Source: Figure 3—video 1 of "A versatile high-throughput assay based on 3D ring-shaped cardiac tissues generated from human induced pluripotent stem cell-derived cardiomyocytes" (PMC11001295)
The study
The authors build a 96-well plate assay in which human iPSC-derived cardiomyocytes (line SKiPSC-31.3, healthy donor), mixed 3:1 with adult human dermal fibroblasts, are seeded into ring-shaped cavities of a moulded PEG hydrogel. They test whether the tissues can be used for mechanical measurements and drug testing.

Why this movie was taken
It is an example of the recordings used for contractility analysis. It shows one tissue 14 days after seeding: a dark ring around a clear central pillar of transparent, deformable gel. Brightfield, no fluorescent marker, single panel, ×10 objective, high-speed camera. No drug or external pacing is described for it. Recordings in the study last 10 s, but the frame interval and playback speed of this file are not given; many frames are duplicates. No clock or scale bar; the paper gives ring size as about 400 µm.

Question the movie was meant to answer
Does the area of the central pillar, or the shape of the ring, change over time, and if so by how much and with what timing?

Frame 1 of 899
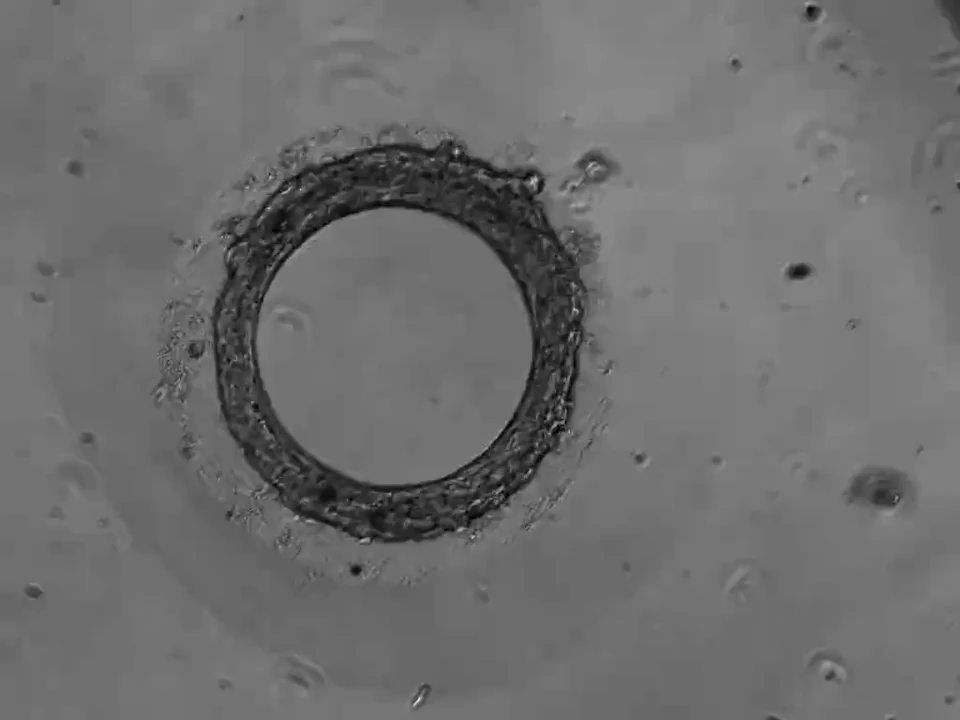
Cardiomyocytes and dermal fibroblasts have built a closed, miniature band of heart muscle around a soft gel pillar. In cardiac tissue generally, an action potential opens L-type calcium channels, calcium entry triggers further release from the sarcoplasmic reticulum, and calcium-bound troponin lets myosin pull on actin. Gap junctions pass the excitation between cardiomyocytes, so many cells can shorten almost together; fibroblasts and their matrix help to compact the tissue and transmit force. Shortening around a ring should squeeze the pillar, whose elasticity then helps to stretch the muscle back. The pillar's area is therefore the force gauge, and with no pacing described, any rhythm would have to arise in the tissue itself, as is common in immature iPSC-derived cardiomyocytes.

At day 14 the ring is continuous and dense enough to scatter light strongly, with elongated texture running largely around its circumference, which suggests but does not prove cell alignment. Its smooth inner margin hugs a nearly circular pillar, while the outer margin is rougher and bears small cell clumps. Scattered cells or remnants outside it probably stayed behind as the tissue compacted inward. Wall thickness is uneven, so force may be too. One frame cannot establish whether the muscle is relaxed or contracting; this pillar outline is the reference for later frames.

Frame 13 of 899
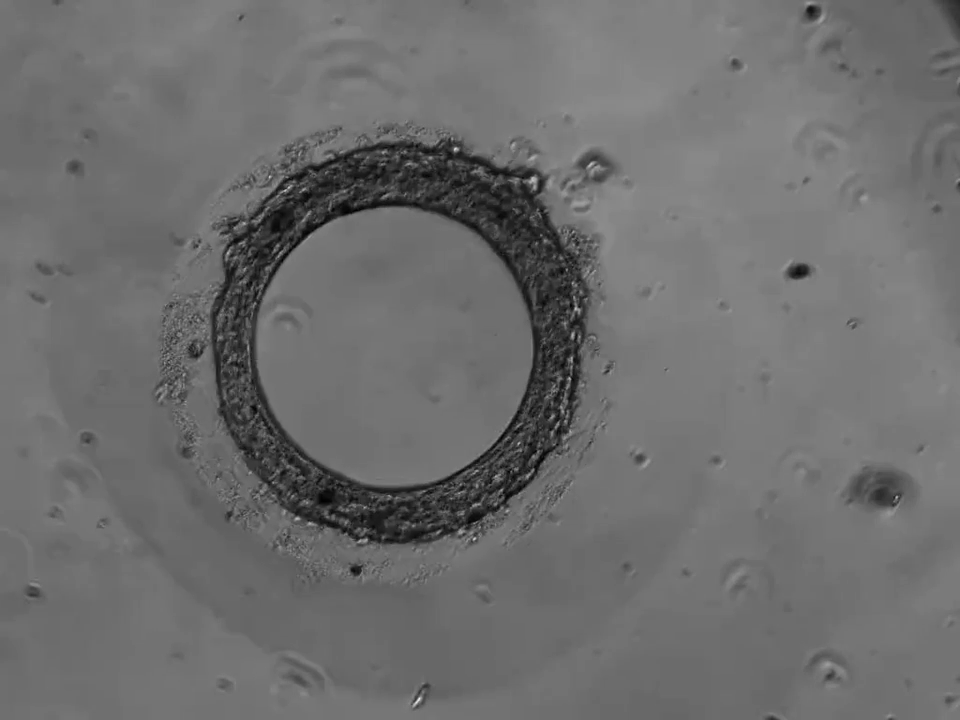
The ring reaches the peak of a twitch and is partway through letting go: its cardiomyocytes shortened almost together around the circumference, squeezed the pillar, and are now lengthening. Pillar diameter falls by a further 5% (roughly 10% of its area) between frame 1 and frame 5, is smallest at frame 7, and is still widening between frames 11 and 13. Stationary debris outside the ring argues against a focus or stage shift. The pillar narrows about equally in both directions and remains nearly round, so activation was close to synchronous at this sampling despite the uneven wall; no travelling wave is resolved.

Underneath, a calcium transient probably drove cross-bridge cycling, and relaxation began as calcium returned to the sarcoplasmic reticulum or left the cell. The compressed gel would then have helped to re-stretch the muscle. Fibroblast tension normally changes too slowly to explain this.

The pillar was already shrinking fast at frame 1, so that frame lies on the rising phase of the squeeze. It is only marginally larger now and still opening, so neither outline is yet a relaxed reference. One beat cannot establish rhythm.

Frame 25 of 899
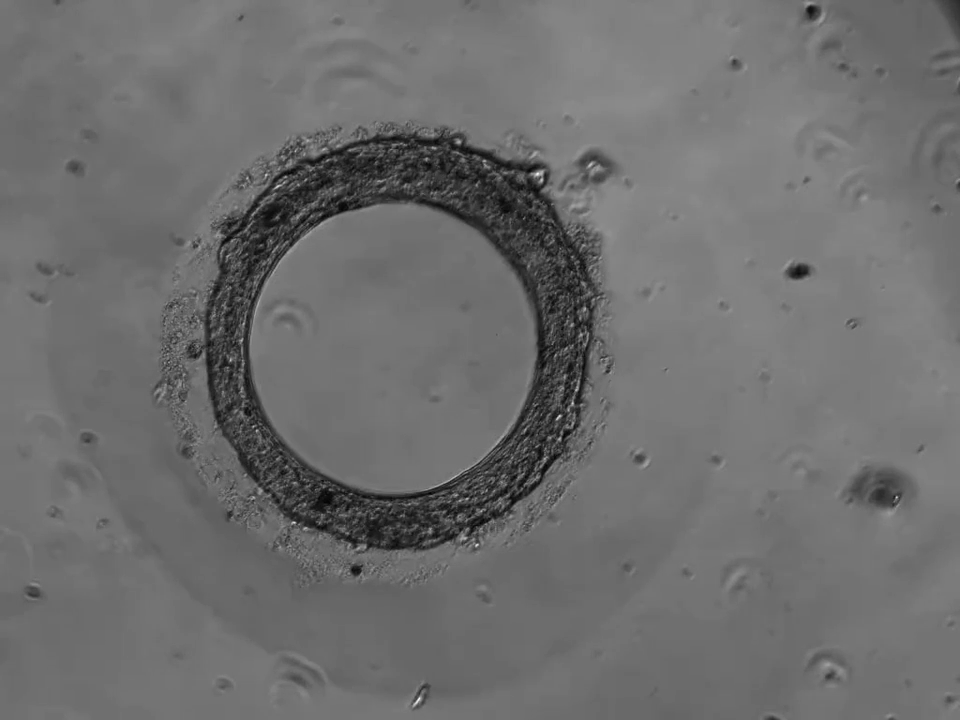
The ring finishes relaxing and then enters a diastole-like rest. As its cardiomyocytes let go, the pillar widens by another 4% in diameter (about 8% in area), mostly by frame 17, then holds steady from about frame 19 to 25. Both margins of the ring move outward and the pillar stays nearly round, so the muscle is lengthening around its whole circumference rather than giving way at one weak segment.

The present outline is the first usable resting reference. Measured against it, the full twitch takes about 10% off the diameter, or nearly 19% off the area.

A slowing approach to a plateau fits cross-bridges detaching as cytosolic calcium falls, while the compressed gel recoils and re-stretches the cells. The quiet period probably represents low calcium before the next excitation; steady fibroblast and passive tension may remain, but this outline cannot reveal it without an unloaded pillar for comparison.

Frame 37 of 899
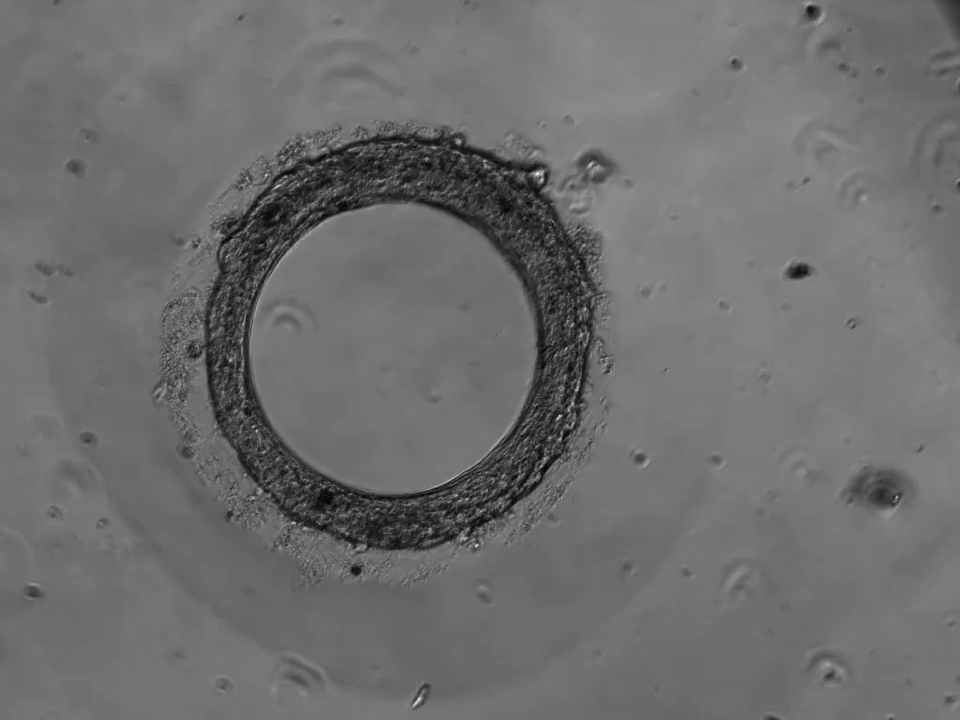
The ring stays at rest: its cardiomyocytes neither shorten nor lengthen measurably, and the pillar keeps the outline it had at frame 25. A beat like the first one, lasting well over a dozen frames, could not have fitted unseen into this interval. The quiet phase has now run from about frame 19 to frame 37, roughly as long as the visible part of the twitch.

The flat baseline supports the present outline as the relaxed reference. No slow further widening suggests that mechanical relaxation is complete at this resolution, and no local twitching suggests that no part of the wall is contracting independently. Cytosolic calcium is probably low throughout the muscle. In spontaneously beating iPSC-derived cardiomyocytes, the membrane often depolarises slowly between beats, driven by pacemaker current and calcium cycling; that could be happening here, but brightfield cannot show it before force develops.

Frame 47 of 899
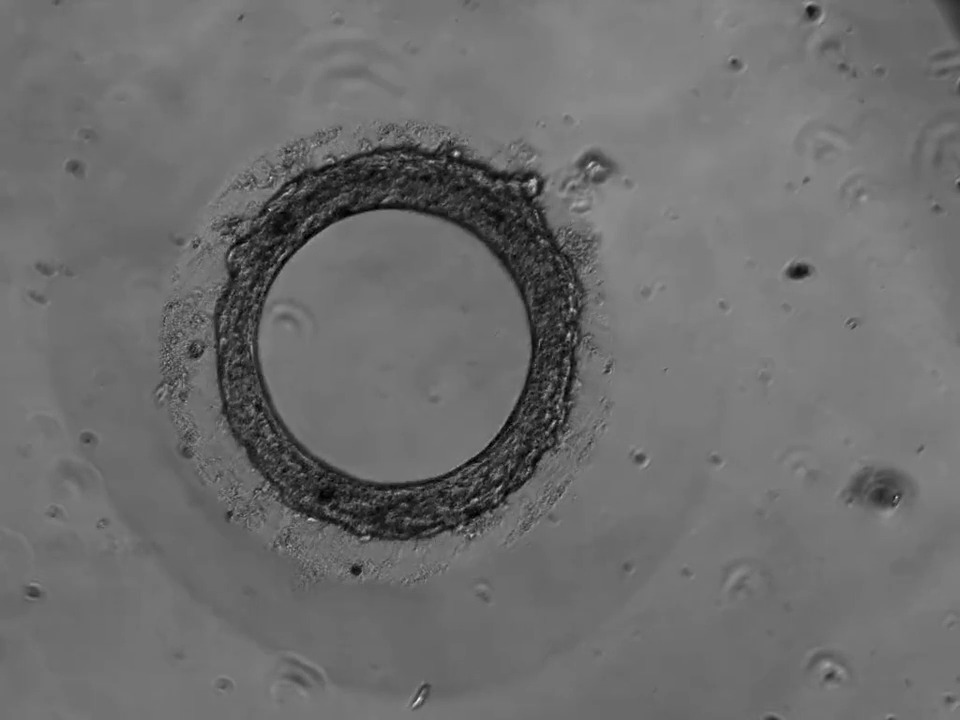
The ring starts a second beat: its cardiomyocytes leave the resting state and shorten around the whole circumference, squeezing the pillar again. Pillar diameter is unchanged at frame 43 and down about 2% at frame 45, but about 6% (12% of area) by frame 47, nearly two-thirds of the first twitch, so this is the upstroke rather than the peak. That acceleration fits a calcium transient recruiting cross-bridges faster than the gel can resist. The pillar stays nearly round and no wall segment bulges, so excitation probably spreads through the coupled muscle quickly compared with the contraction.

Frame 1 had a similar, slightly smaller squeeze on its way up, which gives a provisional beat interval of about 45 frames. With no pacing described, automaticity is the likely trigger, but one interval cannot prove regularity.

The outer margin pulls inward while most of the loose cells and remnants around it stay put; only those right against the margin are dragged along. Most are therefore not firmly coupled to the muscle and carry little load.

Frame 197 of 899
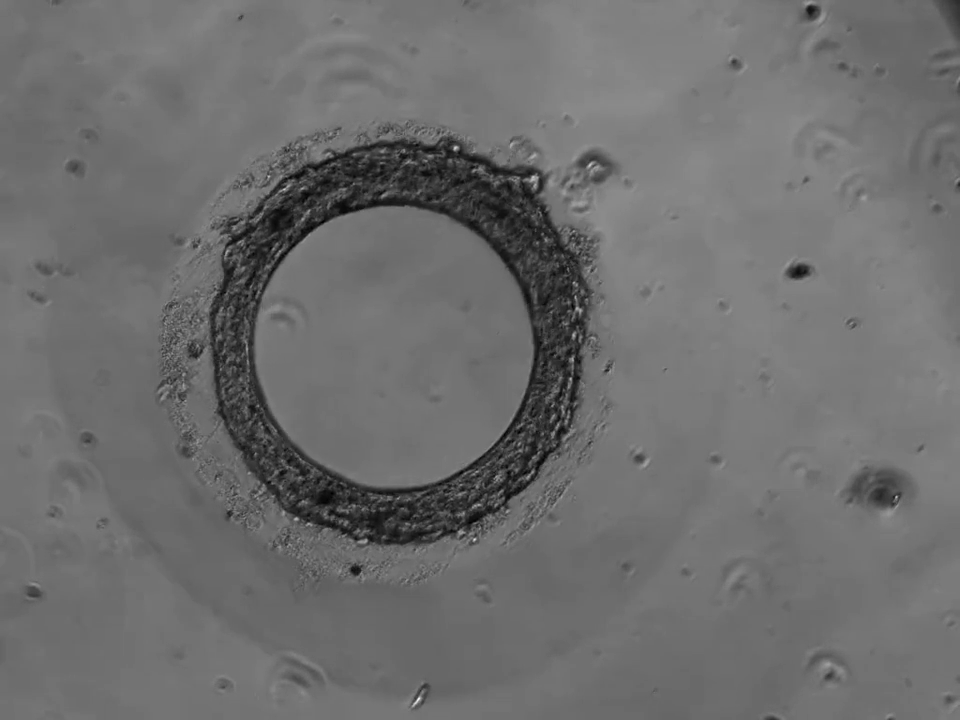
The ring keeps beating in a steady rhythm. Its cardiomyocytes complete four full squeezes in this interval, peaking near frames 52, 97, 143 and 191. Before the last one they are at rest from about frame 163 to 181; they have squeezed the pillar about 6% in diameter by 185 and 10% (nearly 19% of area) by 191, and are letting go at 197 with about 3% still to recover. The beats follow each other at about 46 frames, varying by one or two, which supports the provisional interval.

Both the resting pillar and the depth of the squeeze stay the same as in the first beat, so there is no sign of fatigue, contracture or gel creep. Calcium release and reuptake are therefore probably balanced from beat to beat. The pillar stays nearly round, so coupling still appears to hold around the ring.

In other hiPSC-cardiomyocyte rings an excitation can chase itself around the loop, and those rings showed no long rest between waves (PMC7070090). The clear pause and near-simultaneous shortening here argue against such re-entry and favour a pacemaking source that fires once per beat; its location is not visible.

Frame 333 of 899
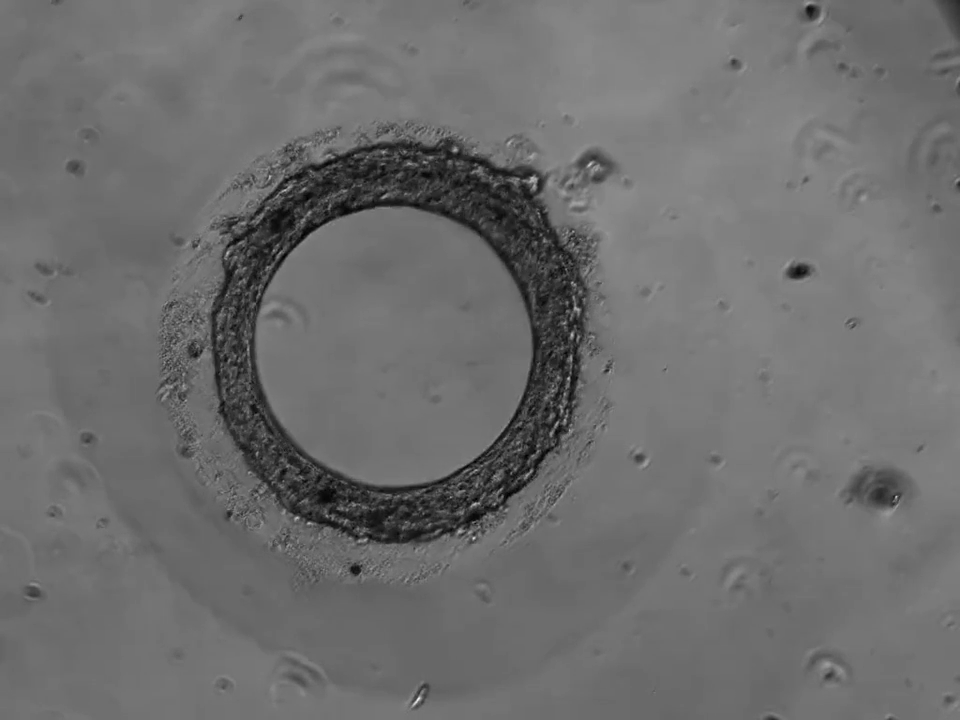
The ring is still beating in the same mode through three more squeezes, peaking near frames 237, 281 and 327, with no sustained change in its resting length or strength. Its cardiomyocytes are a little over half relaxed at frame 287, lengthen nearly to rest by 293–299 and stay quiet through 317. They squeeze the pillar by nearly 5% in diameter at 321 and about 10% (nearly 19% of area) at 327, then are again a little over half relaxed at 333. Frames 287 and 333 match, so the period remains close to 46 frames.

Shortening takes about 9–10 frames from onset to peak. Most of the lengthening takes 11–12, followed by a faint tail, so roughly half the cycle is spent at rest. That pause probably lets calcium be cleared and ion channels recover before the next excitation, so beats neither fuse nor leave residual tension.

All sides of the pillar move inward within the same frames, which fits well-coupled muscle, but not equally far: the margin beside the thinner wall travels farther than that beside the thickest wall, so the pillar's centre shifts slightly toward the thick side. The unchanged resting outline suggests that the gel still recoils elastically. Absolute beat rate remains unknown without the frame interval.

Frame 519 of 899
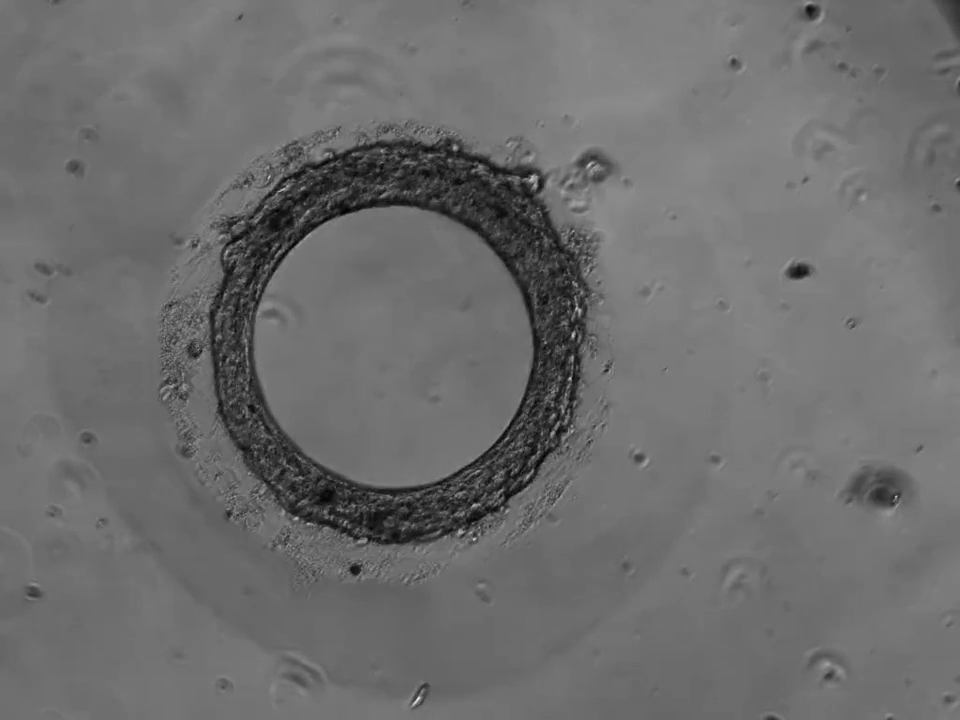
The ring is in the same functional state after four more squeezes, near frames 373, 419, 465 and 512: its cardiomyocytes still contract and let go fully, with no sustained change in resting length or strength. They finish relaxing by about frame 479–485, rest through 501–503, squeeze the pillar by about 6% in diameter at 507 and 10% (nearly 19% of area) at 513, and have recovered to within 3–4% of rest by 519. Beat intervals here are 46–47 frames.

Relaxation has two phases: about two-thirds of the squeeze is lost in the six frames after 513, which is already just past the peak, then a slower tail runs to rest. The fast part probably reflects falling calcium and cross-bridge detachment aided by gel recoil; residual calcium or viscous drag in tissue and matrix could explain the tail.

The beats show no alternation, weakening or incomplete relaxation, which favours stable calcium cycling and one dominant pacemaking source. The pillar stays nearly round even when most squeezed.

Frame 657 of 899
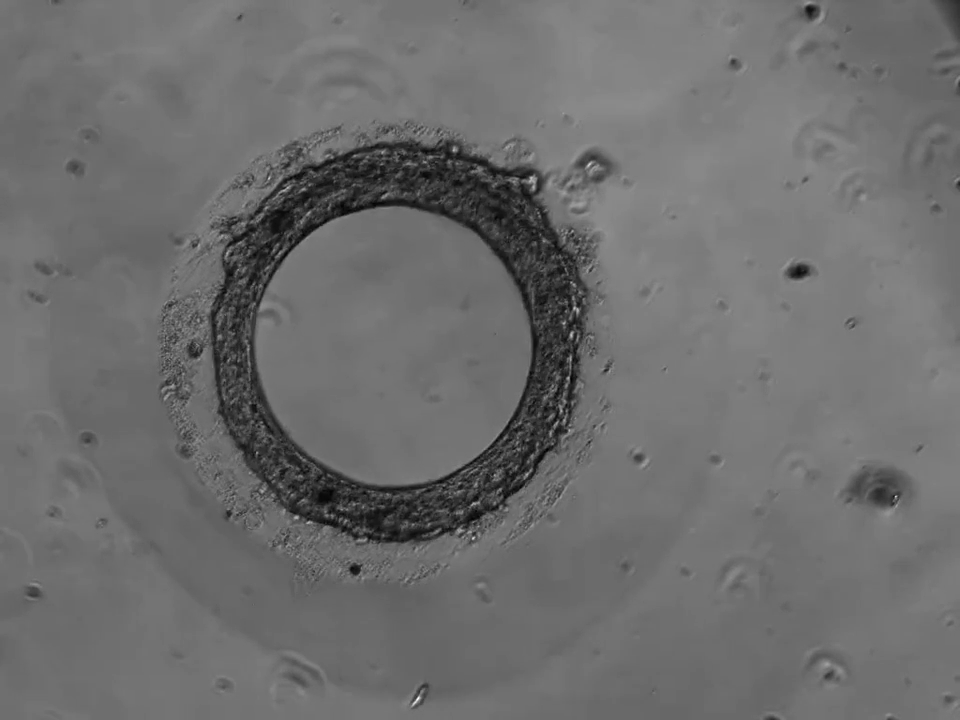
The ring is in the same working state after three more squeezes, near frames 558, 604 and 651: its cardiomyocytes still shorten together and release fully, with no sustained change in resting length or strength. They finish the middle relaxation by 617–623 and stay at rest through about 641. They then squeeze the pillar by about 5% in diameter at 645 and 10% (nearly 19% of area) at 651, slightly earlier in the upstroke than at 507 but to the same depth as at 513. By 657 about 4% remains to recover.

A little over half the squeeze is lost in the six frames after 651, against about two-thirds after 513. The likely reason is phase: 651 lies at the peak, whereas 513 was just past it, so this is not evidence of slower calcium removal.

Force rises somewhat faster than the muscle lengthens: calcium release is probably abrupt, while reuptake and cross-bridge detachment take longer. Full return to the resting outline argues against diastolic calcium building up or the gel yielding so far.

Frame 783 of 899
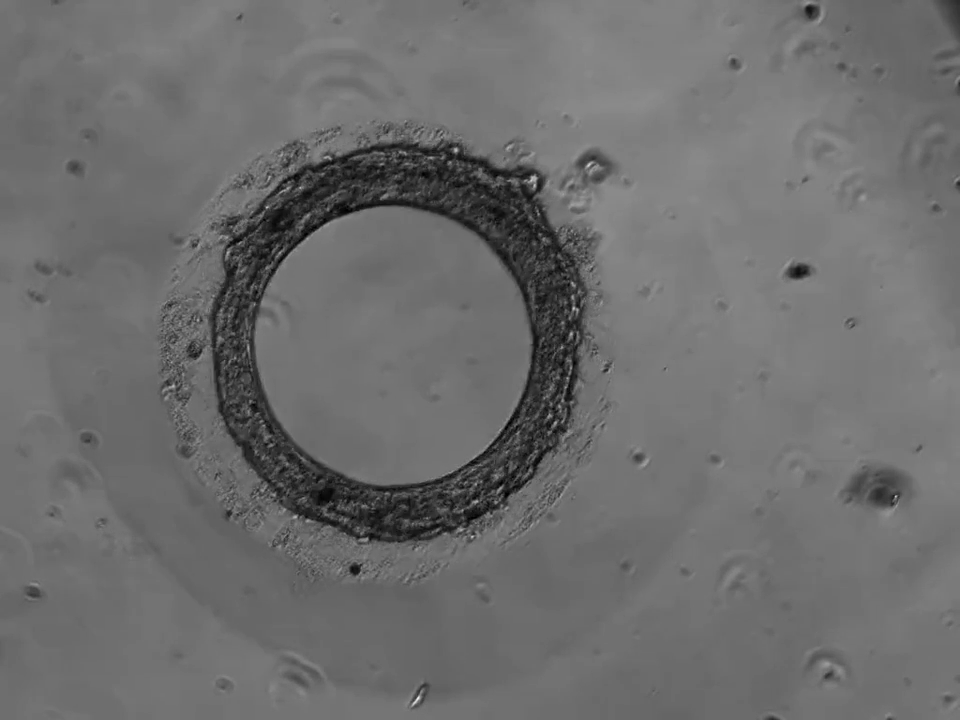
The ring is in the same working state two full squeezes later, near frames 697 and 743, and is beginning a third, with resting length and strength unchanged. Its cardiomyocytes have squeezed the pillar by about 6% in diameter at frame 737 and 10% (nearly 19% of area) at 743. About two-thirds of that squeeze is released by 749, they are at rest from about 755 to 779, and they are about 4% into the next shortening at 783. The pillar is as narrow at 783 as at 657, but then the muscle was lengthening and now it is contracting, so calcium is probably rising rather than falling.

Frame 749 is slightly more relaxed than 657, two beats earlier. A constant period slightly over 46 frames would predict the opposite; the two intervening intervals were a little shorter, about 45.5 and 46 frames, which accounts for it. The beat shape did not change, so this is variation in when the next beat starts rather than in relaxation.

The full release and nearly round pillar still favour balanced calcium cycling, well-coupled cells and elastic gel recoil.

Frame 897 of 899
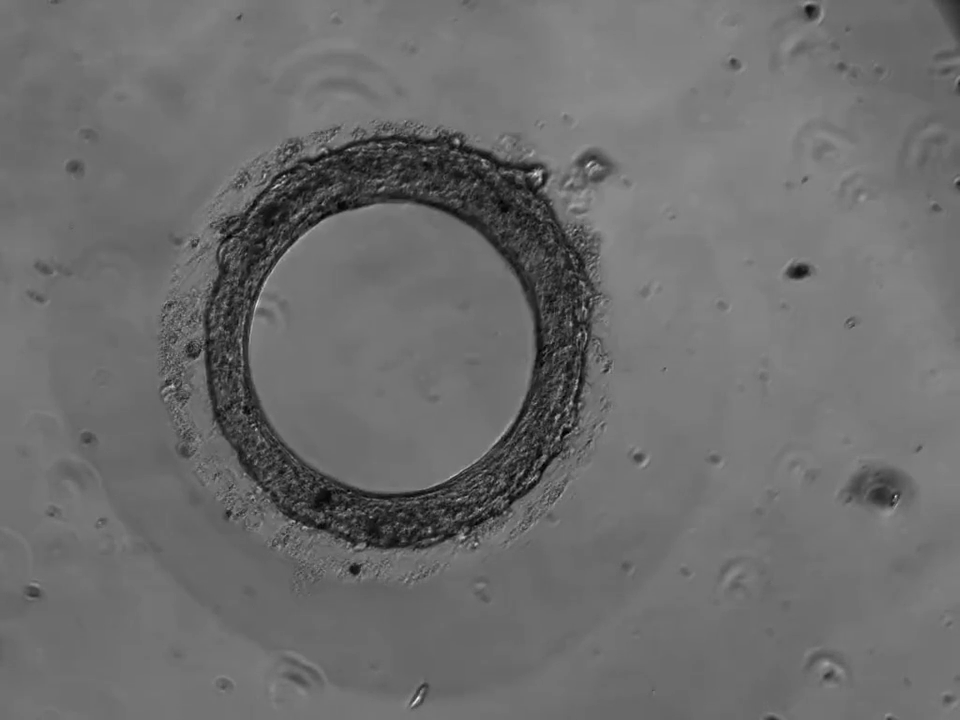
The ring completes three more synchronous squeezes as the recording ends, peaking near frames 789, 837 and 885. Its cardiomyocytes rest from about frame 851 through 875, then squeeze the pillar about 7% in diameter by 880 and 10% (nearly 19% of area) at 885. The muscle is still nearly 4% short of rest at 891 and back within about half a percent at 897.

Most shortening happens within six frames, while the matching part of the lengthening takes between seven and eight, and a faint tail follows. Abrupt calcium release followed by slower reuptake and cross-bridge detachment probably explains the modest asymmetry.

The last two beat intervals, about 47 and 48 frames, are among the longest, so the rhythm may be slowing very slightly; the recording is too short to tell this from ordinary variation. Upstrokes from frame 1 to frame 879 give 19 cycles averaging 46 frames. Each time the pillar loses nearly 19% of its area, stays nearly round and recovers its resting outline. The tissue thus behaves as coupled, apparently self-paced muscle working against an elastic gel, with no visible fatigue or contracture. Beats per second and pacemaker location remain unknown.

